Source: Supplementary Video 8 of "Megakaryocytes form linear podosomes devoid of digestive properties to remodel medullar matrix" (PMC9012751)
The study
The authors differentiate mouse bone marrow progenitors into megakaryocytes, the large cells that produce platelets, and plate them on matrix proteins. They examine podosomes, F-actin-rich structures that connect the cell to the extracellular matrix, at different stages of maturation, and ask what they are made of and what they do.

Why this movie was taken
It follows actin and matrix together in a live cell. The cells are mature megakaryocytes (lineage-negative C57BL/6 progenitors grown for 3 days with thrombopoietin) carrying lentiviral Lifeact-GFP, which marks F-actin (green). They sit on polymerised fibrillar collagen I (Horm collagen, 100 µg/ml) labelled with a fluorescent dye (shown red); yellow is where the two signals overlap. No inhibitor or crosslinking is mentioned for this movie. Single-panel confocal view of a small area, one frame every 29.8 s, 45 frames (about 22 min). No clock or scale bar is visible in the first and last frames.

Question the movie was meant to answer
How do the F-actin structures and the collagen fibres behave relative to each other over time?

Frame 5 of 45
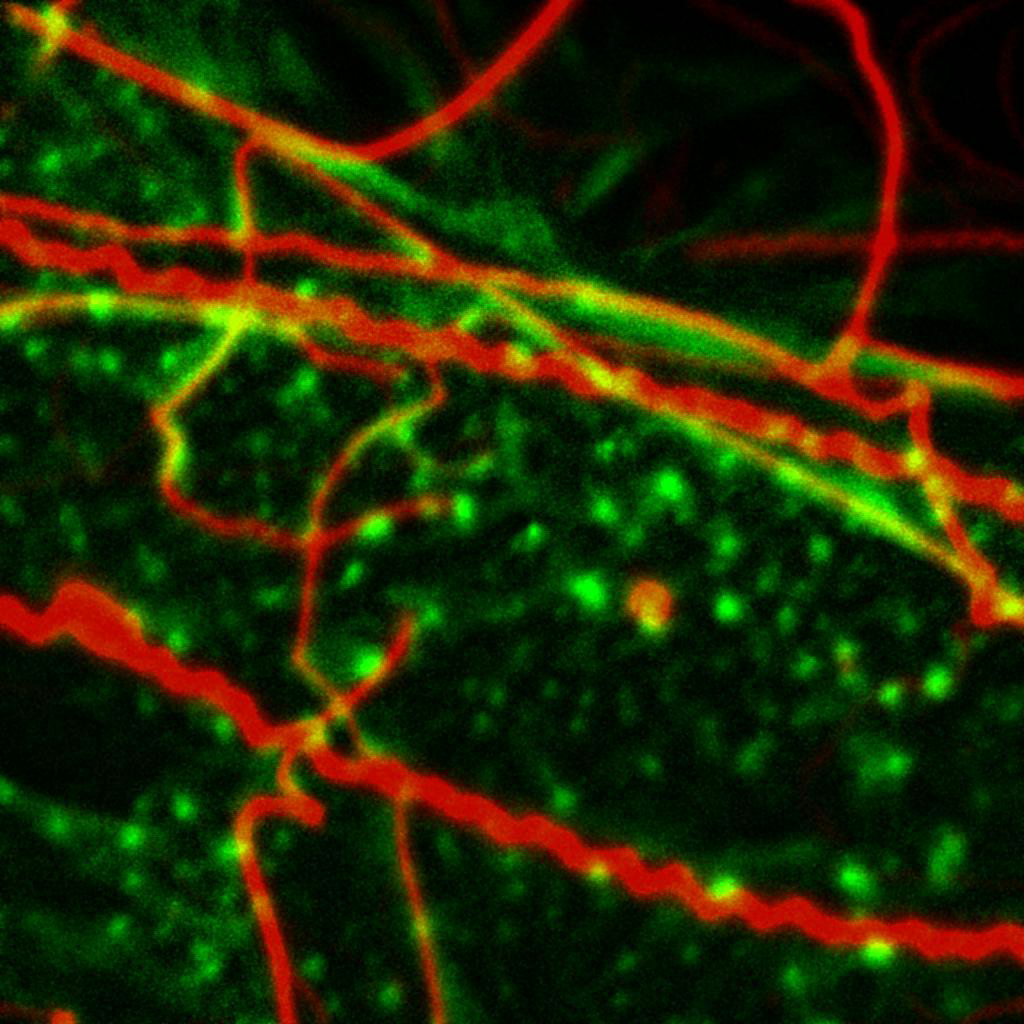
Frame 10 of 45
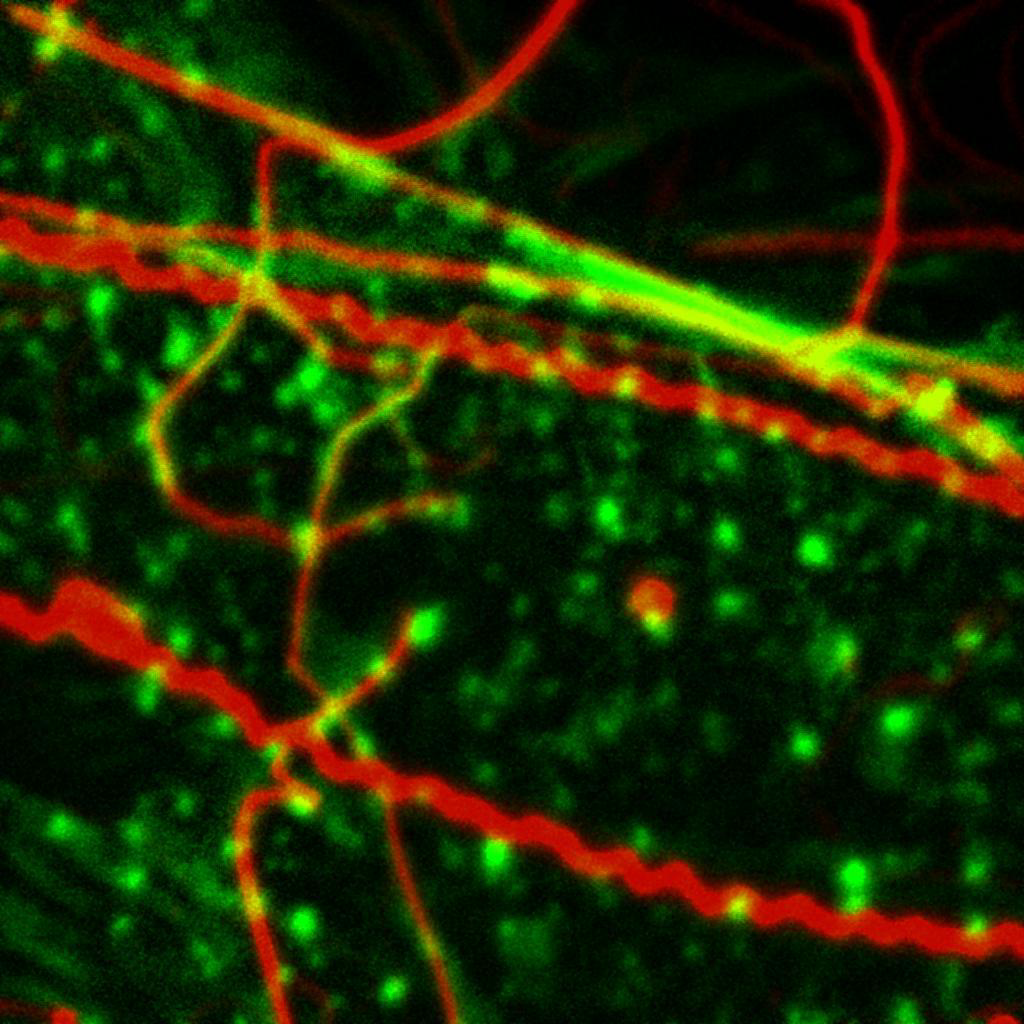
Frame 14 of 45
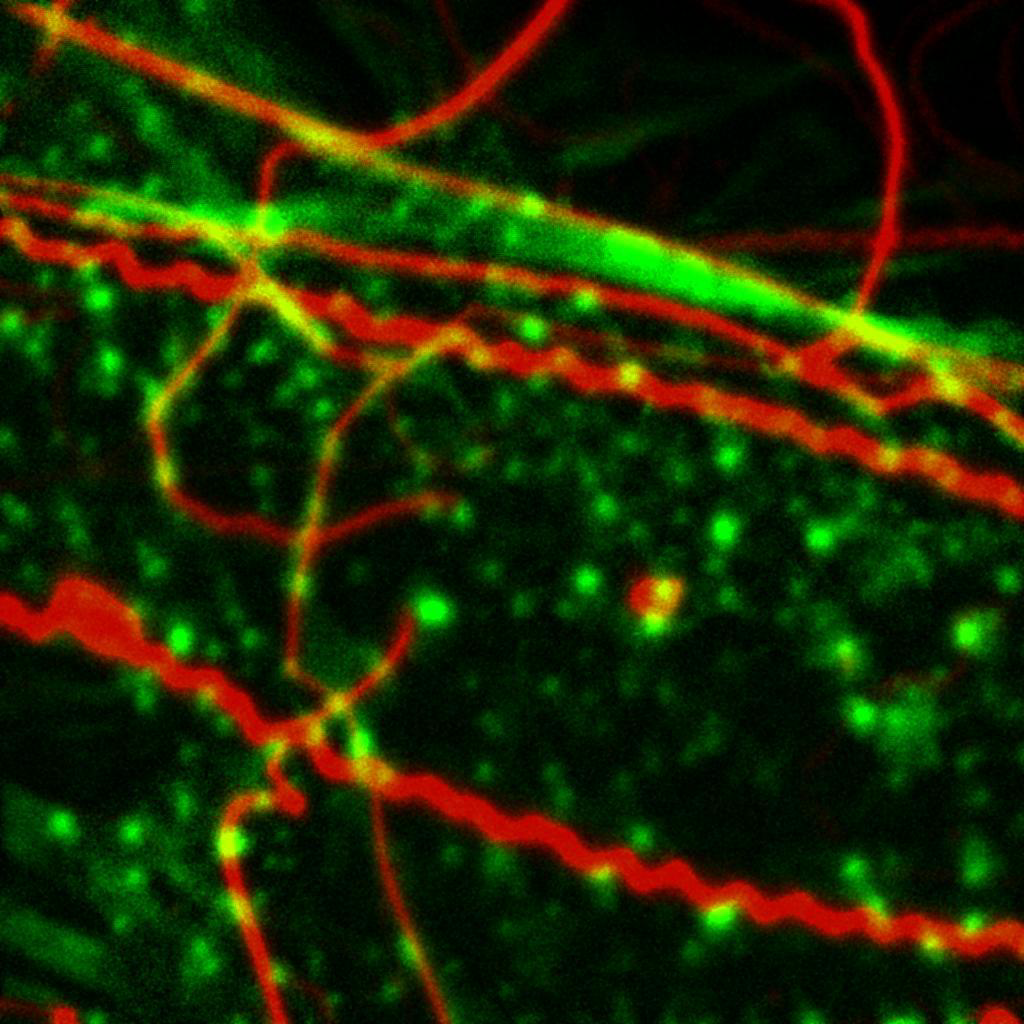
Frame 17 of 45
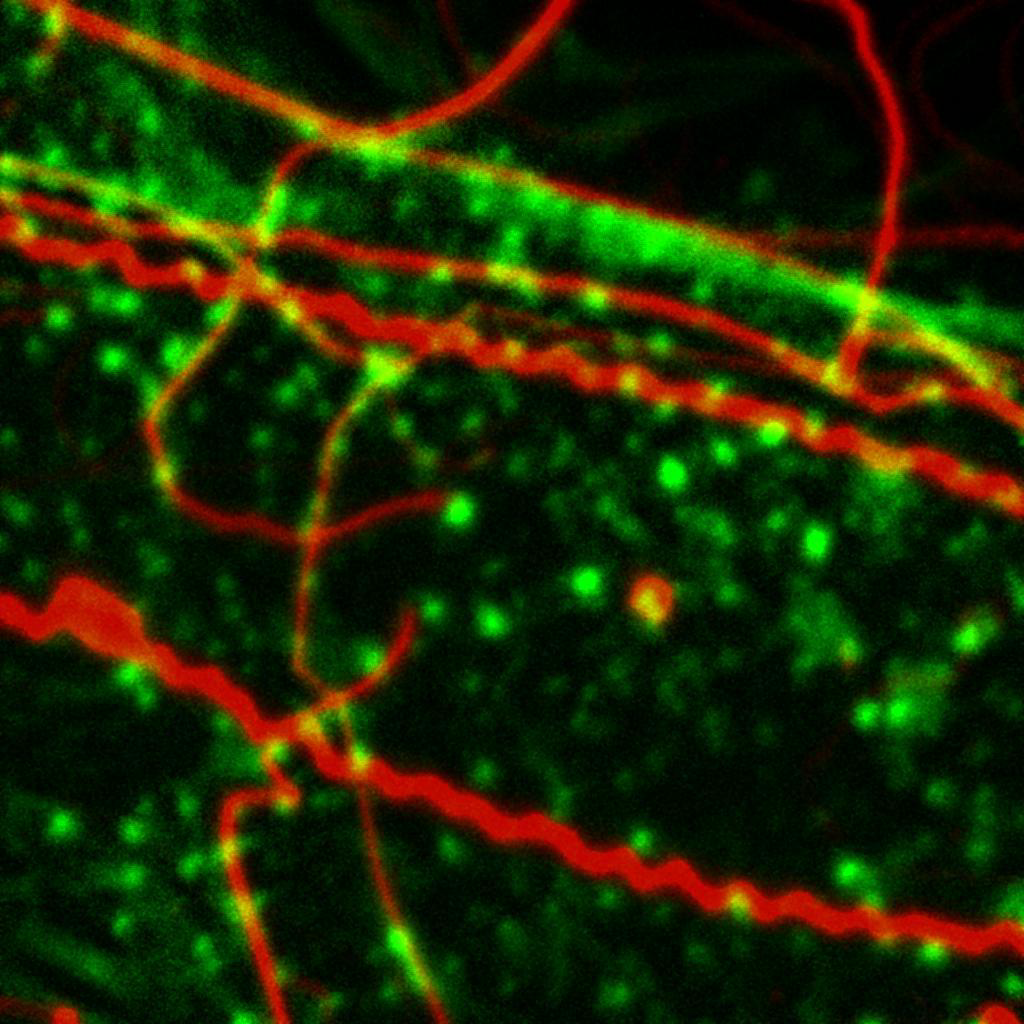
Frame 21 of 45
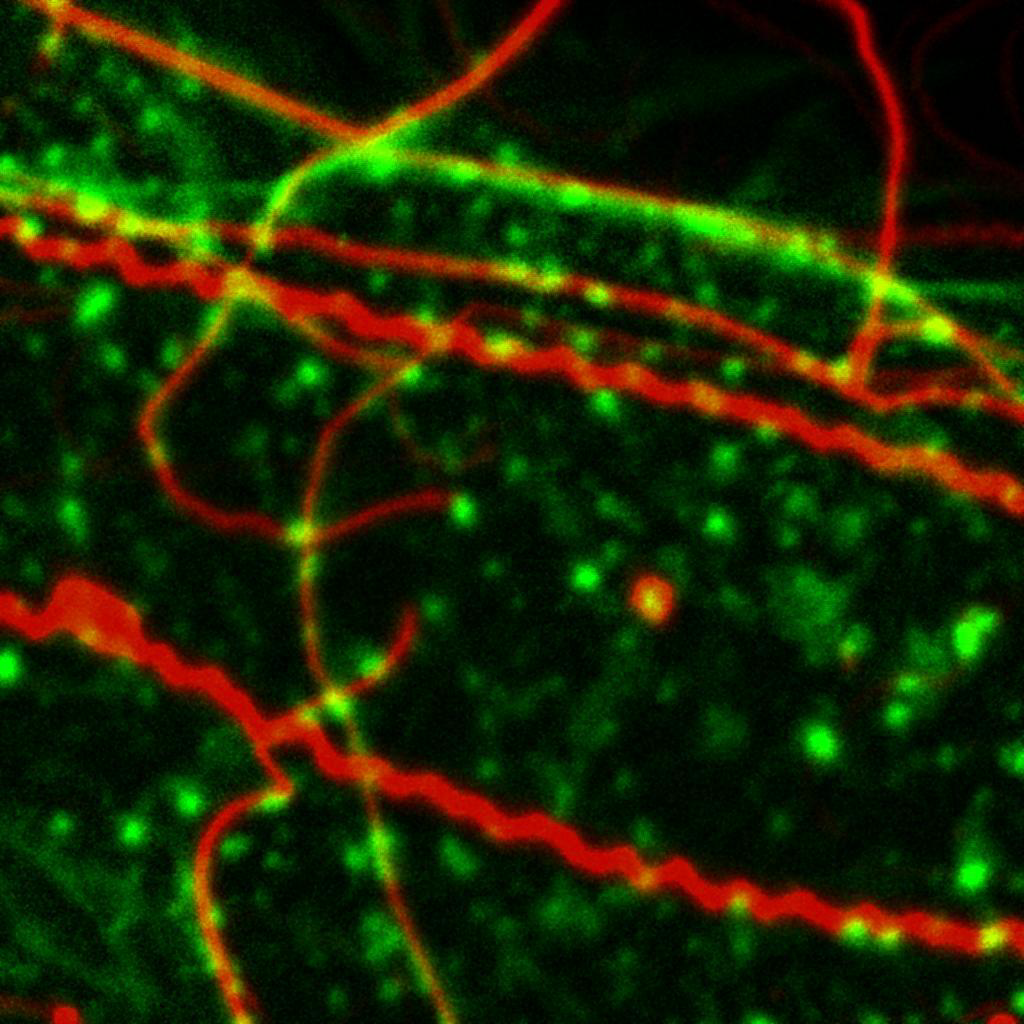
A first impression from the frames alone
Podosome-like puncta occupy the same few addresses for most of the movie, without visible collagen. Seen: a site beside the rounded collagen piece holds a punctum in most frames from about 4 to 37. Two neighbouring sites are filled repeatedly from about frames 9-10 to 45. One of these looks empty around frames 18-21 and is filled again at nearly the same place by 22-23, so this includes re-formation as well as one lasting spot. Meanwhile the margin, a thin fibre and most other puncta move or turn over. Known: podosome cores usually turn over within minutes. Inference: the sites may keep a memory, such as a residual integrin/talin/vinculin ring, a membrane or cortical landmark, or an unlabelled fibril or matrix dimple. The sites could act as fixed anchors while the cell moves collagen elsewhere.

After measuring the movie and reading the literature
Actin dots flicker at fixed megakaryocyte sites
On the underside of one megakaryocyte, 8 of 46 actin-dot sites stay filled most of the time over 18 minutes with no labelled collagen visible at those tested, and established dots that blink out nearly always reappear in the same place, but almost always after only one missing frame, so a lasting memory of an emptied site is not shown.

The part that fails comes first. The reader proposed that sites keep a memory after a podosome has gone. When a dot is truly lost for two frames or more, it returns in 3 of 8 cases, against 18% at equally empty places nearby, which chance could give. In Video 5 truly lost dots mostly stay away over the next four frames: 0 of 2 to 4 of 13 return, depending on threshold. No ring marker, z-stack or second matrix channel exists to test a mechanism.

The observation itself holds. Three dots on the open underside of this one cell lie at nearly fixed addresses in 36, 33 and 34 of 45 frames. In the collagen-free area the most used spot is filled 87% of the time, against at most 31% in 60 randomised versions, and occupancy stays 2.8 times chance after 15 minutes. Such sites are a minority: 8 of 46 are filled at least 80% of the time. Drift, bleaching and common focus changes do not explain them. Red at ten sites is about what green bleed predicts, while a faint fibre stands out; unlabelled collagen remains possible.

Established dots do blink at fixed places. After dropping to baseline for at least one frame, 13 of 15 came back within four frames, or 11 of 12 counting one event per site, against 15-17% nearby. But 13 of the 15 gaps lasted a single frame, about 30 s, so a core that dims, shortens or briefly leaves the section is enough. The reader's example, empty in frames 18-21, is genuine: it refilled 18 pixels to the left, then at its old centre. It is the one clear long gap that refilled among these 15.

Persistence repeats in Video 5 over 76 minutes, where two sites are filled in 103 and 104 of 104 frames; collagen is not shown there. The other three movies opened cannot test it.

The best reading is a long-lived podosome with a flickering core. The source paper reports collagen-associated dots stable for 90 minutes to hours and shows this movie in Fig 5b for fibre traction. Fig 7a shows active beta1 mainly on fibres, which does not favour it as the off-fibre holder. In dendritic cells, a lasting beta2 integrin framework hosts returning cores at about 17% of sites (PMC4179490), and in-place oscillation is known (PMC10202956). What is left is a small extension to megakaryocytes, in one cell. Lifeact with vinculin or beta1 integrin, at 5 s intervals with z-stacks, would separate flicker from re-formation.

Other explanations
1. True loss with re-formation on a lasting adhesive site (about 15% as the main cause). For: C, 4 frames at baseline then refilled. Against: n=1 clear long gap; >=2-frame losses 3/8 versus 18%, p=0.17.
2. Unlabelled/very thin collagen, dimple or adsorbed protein under the site (about 10%). For: collagen-coated dish; B and C lie in the path swept by the thin fibre in frames 1-6. Against: ten sites tested show no appreciable red above bleed; A was not swept.
3. Neighbour drifts in, or the dot wanders out and back (about 5%). For: C refills first 18 px off centre. Against: 11/12 sites versus 15%.
4. Chance at this density: excluded for persistence, not excluded for returns after >=2 frames.
5. Stage drift, bleaching, common focus change, repeated frames: excluded. Local z-movement of a single dot out of the section cannot be excluded and is part of the best explanation (compare podosome oscillation, PMC10202956).

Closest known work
PMC4179490 (opened, passages), nearest: in dendritic cells beta2 integrin forms a persistent framework hosting repeated actin cores at the same or adjacent sites, about 17% of sites, core lifetime 196 s. Same: cores recur at one address. Differs: dendritic cells, ring marker imaged. Left as new: only the megakaryocyte case and sites without visible labelled collagen, in one cell.
PMC9012751 (source, passages): long stability of collagen-associated dots.
PMC10202956 (opened, passages): podosome actin oscillates in place with period 5-8 min; the six sites tested here show no consistent period.
PMC12364889 (opened, passages): megakaryocyte invadosome review, no site recurrence in passages seen.
PMC5708734 (opened): cortical Lifeact clusters that move and merge in seconds.
PMC1779809 (opened, no match).

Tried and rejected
Hidden collagen by bleed-matched red: no appreciable excess. A raw comparison seemed to show red at sites above its ring; it compared a mean with a median and ignored bleed, so it was dropped. Long-gap memory: not above local chance in either movie. Loose missing-peak gap test: superseded by the baseline tests. Common focus change: none. Periodicity: none consistent in six sites. One event per site to remove C's repeats: result holds. A check gave no output and a check failed; both were rerun. Not possible here: ring marker, z-stack, unlabelled-collagen imaging.

